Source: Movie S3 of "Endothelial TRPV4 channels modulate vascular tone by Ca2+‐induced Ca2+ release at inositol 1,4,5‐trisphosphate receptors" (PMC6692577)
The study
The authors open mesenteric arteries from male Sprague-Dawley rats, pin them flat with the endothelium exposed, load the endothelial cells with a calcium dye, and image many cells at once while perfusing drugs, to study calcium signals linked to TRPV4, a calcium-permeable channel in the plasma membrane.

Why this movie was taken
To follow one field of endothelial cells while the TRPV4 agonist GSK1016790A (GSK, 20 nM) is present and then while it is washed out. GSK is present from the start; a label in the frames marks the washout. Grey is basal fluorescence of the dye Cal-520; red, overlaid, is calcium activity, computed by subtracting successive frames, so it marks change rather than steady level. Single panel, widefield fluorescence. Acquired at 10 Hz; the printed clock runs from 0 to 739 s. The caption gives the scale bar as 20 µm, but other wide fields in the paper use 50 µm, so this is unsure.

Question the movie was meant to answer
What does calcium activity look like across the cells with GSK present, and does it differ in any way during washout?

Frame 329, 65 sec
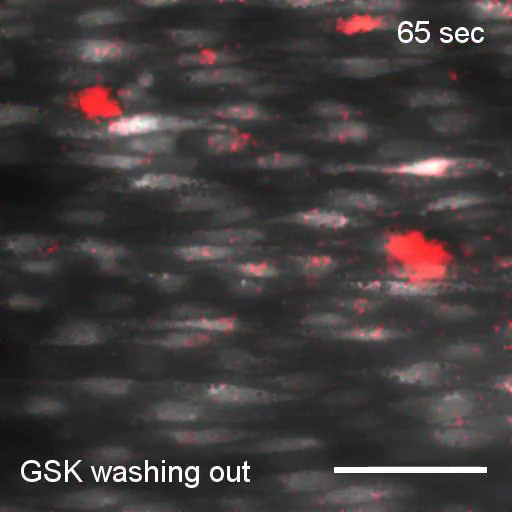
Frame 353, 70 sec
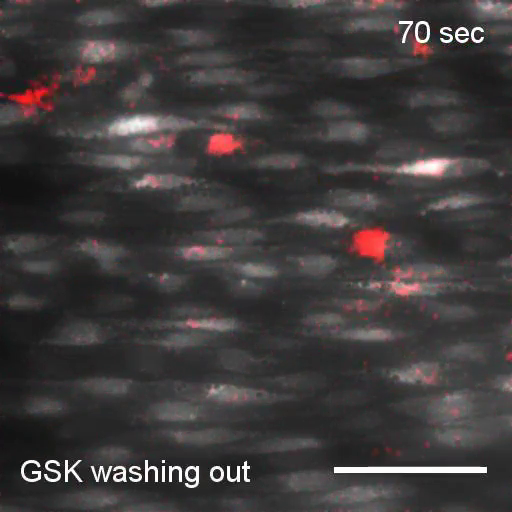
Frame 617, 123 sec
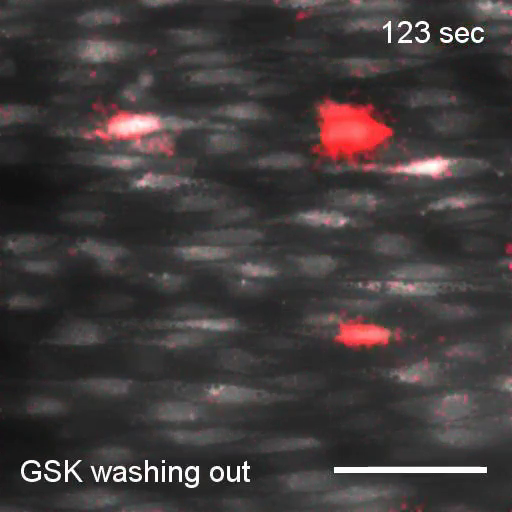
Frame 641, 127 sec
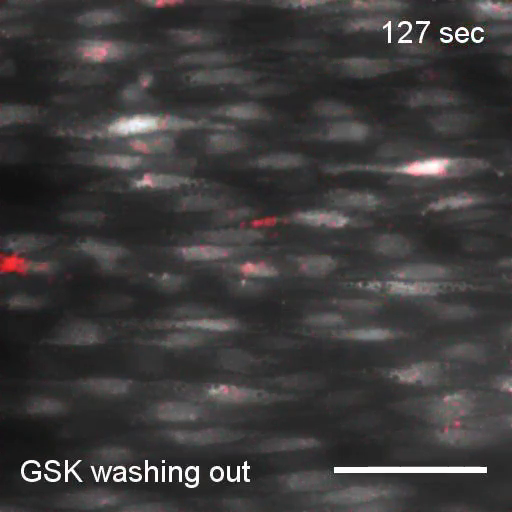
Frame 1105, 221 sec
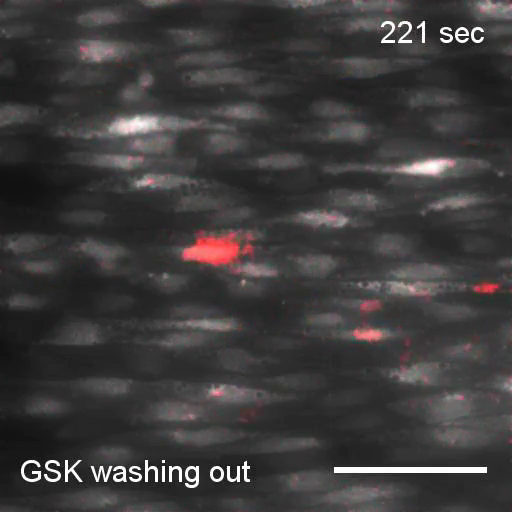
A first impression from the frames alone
The origin of two early waves reopens at 232 s but launches no visible wave. Seen: a spot starts a lengthwise wave at 58 to 64 s, and a stronger wave starts close to the same place at 65 s. At 232 s a compact spot lights at almost the same position as the 65 s start, while the sheet is otherwise nearly quiet, and the following notes report no wave. Inference: the initiation site survives washout but the amplification that turned it into a wave has been lost. This separates starting a signal from propagating it at one identified site. The notes do not link these events.

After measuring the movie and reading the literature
One calcium start site keeps firing after washout
One spot in an artery-lining cell launched a single calcium wave just after the drug began washing out and then fired seven more times at the same place without launching another, but repeat spots with variable reach were already known in this tissue and washout was not shown to be the cause.

A calcium wave in the endothelium needs a place to start and a cell able to carry it. The first reader proposed that one start site outlives the TRPV4 agonist while the wave it launched does not. The place is confirmed; the cause is not. No blocker was applied during washout, no raw fluorescence is available, and no other movie has a washout.

The spot at 232 s is real and lies within about 4 px of where the 65.8 s wave first appears. That wave moves left at 15 px/s, about 5 um/s with the 50 um bar used in Fig S9 for this field. The 232 s event leaves two faint flanks and goes no further. The wave at 58.8 s starts about 29 px away, so one of two early waves shares this origin. The shared wave itself falls just after the washout label.

The reader missed the repetition. The site fires seven times in washout, about every 22 s from 134 to 265 s, and none of the seven follows the wave's path. The largest still cover about 13 um, so they are confined spreads, not points.

Does this hold for the sheet? Places do: 59% of 183 washout events start near early ones, against 16% by chance. Far-travelling events become rare: 20 of 124 under GSK, 0 of 69 at 180-300 s. But three results go against a general loss of reach. Median event size does not change (195 against 171 px, p 0.34). At 36 places active in both periods, size falls in 20 and rises in 15 (p 0.12). Crowding under GSK merges neighbouring events and inflates early ones. Initiation also collapses, about 24-fold, and large events still occur at 248, 374 and 526 s elsewhere.

So I put about even odds on falling TRPV4 drive having shortened this site's reach, and about one in three on ordinary variation, since Movie S1 mixes large and small events at 13 of 24 sites with no washout. That the source is IP3 receptors is inferred from the paper's blockers on GSK waves.

The paper states that waves stop at washout, plots residual spikes without comment in Fig S9, and shows local events preceding waves at onset. The same laboratory had already reported, at rest in this artery, single locations giving repetitive events of varied spread (PMC6341391). What remains new is one site followed through a washout. A useful test is a 10 Hz per-site count of firings and of the fraction that propagate, with an IP3-receptor blocker added during washout.

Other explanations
(a) Ordinary variation in reach at a fixed release site, not caused by washout: about 35%. FOR: n = 1 wave at this site; Movie S1 mixes sizes at 13 of 24 sites without washout; per-site paired size change is not significant; the lab reports the same at rest. AGAINST: fewer far-travelling events sheet-wide, itself open to merging bias.
(b) Residual TRPV4 influx events with no store release: about 8%. FOR: paper shows local GSK events at cell ends. AGAINST: spread of about 13 um with a moving centroid, although widefield blur weakens this.
(c) Neighbours refractory or uncoupled: about 4%, untestable from change-only red.
(d) Overlay artefact, drift or bright-cell shimmer, or chance overlap: about 3%. AGAINST: discrete peaks over near-zero background; 7 washout events within 12 px against 0.35 expected at uniform density. The neighbouring bright cell near (125,118) does shimmer and was excluded.

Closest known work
Nearest: PMC6341391 (opened, passages; same laboratory, rat mesenteric en face, Cal-520). At rest, "Often, a single location would give rise to repetitive Ca2+ events, although the properties (e.g. magnitude, spatial spread) of events that arose from single sites varied"; partial waves predominate. SAME: tissue, dye, fixed repeat site, varied reach. LEFT AS NEW: one site followed through a TRPV4-agonist washout, n = 1.
PMC6692577, the source (opened): local events then waves at GSK onset; waves stop at washout.
PMC5702060 (opened, passages): immobile, recurring puff sites in HEK293 cells; puffs lead to waves as the stimulus rises; no TRPV4 or tissue.
PMC7139994 (opened, passages): endothelial TRPV4 loss in mouse carotid leaves a similar number of sites and events but changes event dynamics; no washout.
PMC11654454 (opened, passages; nothing relevant found). PMC4300085 (abstract only; model of abortive and propagating waves).

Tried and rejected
Shared origin for both early waves: rejected, about 29 px apart. Single isolated reopening: rejected, seven washout firings. Chance overlap: rejected. General loss of amplification: not supported, since medians and paired per-site sizes do not fall significantly and large events persist. Early-large sites losing large events in washout (10 of 11): not usable, equals base rate. For early-large origins, the reverse test (early origins with a washout event nearby) was also not significant, 28% against 16%, p 0.10. Fig S9 spikes as this site's trace: dropped, alignment uncertain. Literature: seven searches, no per-site washout study returned.

